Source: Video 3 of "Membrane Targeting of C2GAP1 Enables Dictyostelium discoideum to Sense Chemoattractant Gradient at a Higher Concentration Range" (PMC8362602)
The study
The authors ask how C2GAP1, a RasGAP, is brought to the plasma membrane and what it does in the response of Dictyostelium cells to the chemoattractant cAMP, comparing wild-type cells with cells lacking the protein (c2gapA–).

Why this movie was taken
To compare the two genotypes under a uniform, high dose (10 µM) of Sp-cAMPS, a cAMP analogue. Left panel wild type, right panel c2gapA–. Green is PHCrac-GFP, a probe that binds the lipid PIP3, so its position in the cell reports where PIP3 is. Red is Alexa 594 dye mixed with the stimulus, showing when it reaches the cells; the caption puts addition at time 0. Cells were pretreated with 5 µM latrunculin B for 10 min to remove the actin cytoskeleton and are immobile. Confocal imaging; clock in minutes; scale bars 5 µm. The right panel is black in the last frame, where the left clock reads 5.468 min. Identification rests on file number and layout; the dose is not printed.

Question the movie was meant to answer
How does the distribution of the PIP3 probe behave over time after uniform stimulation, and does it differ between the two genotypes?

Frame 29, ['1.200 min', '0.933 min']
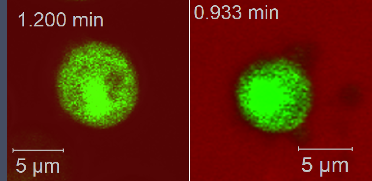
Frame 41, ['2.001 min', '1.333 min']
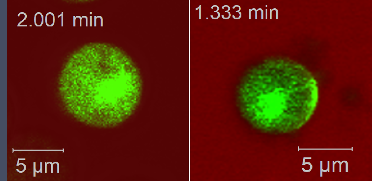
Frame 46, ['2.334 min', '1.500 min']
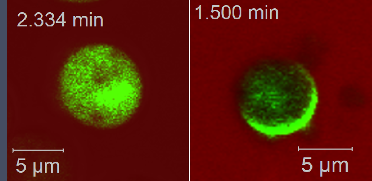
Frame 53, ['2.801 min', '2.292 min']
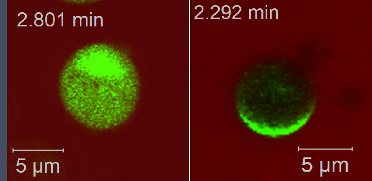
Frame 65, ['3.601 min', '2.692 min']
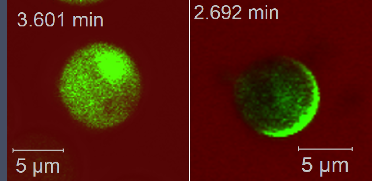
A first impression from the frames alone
Delayed, spontaneous polarization: after a complete first shutoff the mutant fires one local PIP3 domain under uniform stimulus without F-actin. Seen: both cells make a PIP3 rim by frame 6 and lose it by about frame 9. The mutant is then quiet for about a minute. A single PHCrac-GFP spot appears near frame 39, becomes a crescent, and some domain is present in every later mutant image shown. The wild-type cell never re-fires through 5.468 min. Known: RasGAPs oppose Ras and PI3K, and latrunculin-treated cells can form PIP3 waves. Inference: C2GAP1 may set a late firing threshold rather than the first shutoff. The second response is a localized, self-sustaining state, not a prolonged or repeated global burst. The contrast may be the authors' own point, but the minute-long silence before a single-site onset needs its own explanation. Dye around the mutant falls before and during onset, so a falling dose is a rival cause.

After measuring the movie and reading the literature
Mutant cell re-fires on one side
In one filmed cell lacking the brake protein C2GAP1, the first response switched off and about a minute later a signalling patch lit up on one side and stayed while shifting around the cell; the authors already report this second, lasting response, but do not measure its one-sided start.

What caused the second response cannot be tested in these movies: there is no unstimulated mutant, rescue, constant perfused dose or Ras probe. What can be tested is whether it happened and how it began, in one mutant and one wild-type cell.

It happened. Both cells send the PIP3 probe to the membrane and take it back. The mutant then has no membrane domain above noise until frame 40, about 70 s after dye arrival. In four frames one connected arc grows from 35 to 145 degrees, and cytosolic probe falls from 174 to 67 by frame 47. An arc is present in all 49 later frames analysed. The dot at frame 39 is suggestive by eye but within noise. In the wild-type cell the same measure finds the first rim, and later only 5 of 50 frames pass weakly, beside a vacuole.

Some results go against the reader's wording. The interval was not shown to be silent: cytosolic signal drifts to 0.79 of its start by frame 38, against 0.88 in wild type, and the mean curve of 12 mutant cells has a raised shelf. 'Spontaneous' is not shown either, because a dye slope under 2% points roughly toward the onset side. Against that slope as the guide, the crescent later wanders and appears on the opposite side while the slope keeps its direction. The falling-dose rival is weak: dye is level for about 24 s up to and through onset. The wild-type dye is clipped, so the two doses cannot be compared.

The main point is the authors' own. Their text describes a secondary, persistent accumulation, and Fig 3 shows the crescent, the delayed rise and the failure to adapt. Fig 4 is a different assay. Their 2022 review assigns the fast turn-off to DdNF1 and the lasting step to C2GAP1, which is the reader's inference. Their 2026 paper reports that C2GAP1 leaves the membrane by about 60 s and returns, matching in time. Self-organized PIP3 domains in wild-type cells under latrunculin and caffeine, both used here, are attributed to excitable Ras.

What is left is the manner of onset: one site, fast spread, wandering, seen in 1 of 1 cells. Whether the gradual mean hides abrupt local firings needs single-cell traces. The 2017 primary report was not available to me and may already show it.

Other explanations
(1) Wave due to latrunculin plus caffeine, independent of the stimulus: Methods give 2.5 mM caffeine and 5 uM latrunculin B; WT cells in similar drugs make PIP3 waves and standing domains. Against: WT adapts here and in Fig 3D; the mutant has no domain in 4 pre-dye frames (only about 0.1 min, too short to exclude). As sole cause about 12%.
(2) Falling dose triggers firing: dye nearly halves before onset but is level for about 0.4 min up to and through it, and the step at frame 48 comes later. About 8%. Dye brightness may not equal dose, and WT dye is clipped, so there is no control.
(3) Small residual gradient picks the site, about 25% as a contributor: the dye slope is 1.7-1.9% across the cell toward 290-297 deg at onset, near the crescent at 305-311. This speaks for the rival. Against: the same direction is fitted before dye (on a near-black level), and the crescent later leaves to 31 deg and to the left side while the slope stays at 290-312.
(4) Site inherited from the first rim (316 vs 326 deg): one coincidence, untested.
(5) Focus, splice or clipping artefact at onset: rejected; radius is stable at 39-41 px in frames 35-47 and the clock is continuous.

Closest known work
PMC8362602 (source, opened): same secondary response, crescent drawn, onset not analysed. PMC9630474 (opened), nearest for the inference: says DdNF1 does the quick first turn-off and C2GAP1 the persistent second step; the reader's main idea is thus in print. Differs: no one-site onset under uniform dose in passages read. PMC13163001 (opened): two-phase C2GAP1 recruitment at uniform 10 uM; crescents in mutants shown in gradients. PMC6432713 (opened): Ras excitability breaks PIP3 symmetry in WT with latrunculin and caffeine, no RasGAP mutant. PMC8479871 (opened): 3D PIP3 waves in WT. PMC5997169 (opened): no such case. Not opened: Xu et al. 2017 PNAS, the primary report (the id I guessed was not available), Kortholt 2013, Postma 2004; any may show this pattern. Left as possibly new: only the frame-by-frame manner of onset in one cell.

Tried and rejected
Onset at frame 39: within noise on the contrast measure, so moved to frame 40. Complete silence: not supported, given the pre-onset cytosolic drift and the Fig 3B shelf. WT dye as dose control: clipped. Rim/inner ratio arc widths in a check were unstable because thick clipped crescents enter the inner ring; not used. Cell mask of a check lost the dim side of the mutant after frame 47; not used. Video 4 as negative control: too short. Strict absence in WT: 5 of 50 late frames pass the limit weakly beside a vacuole.

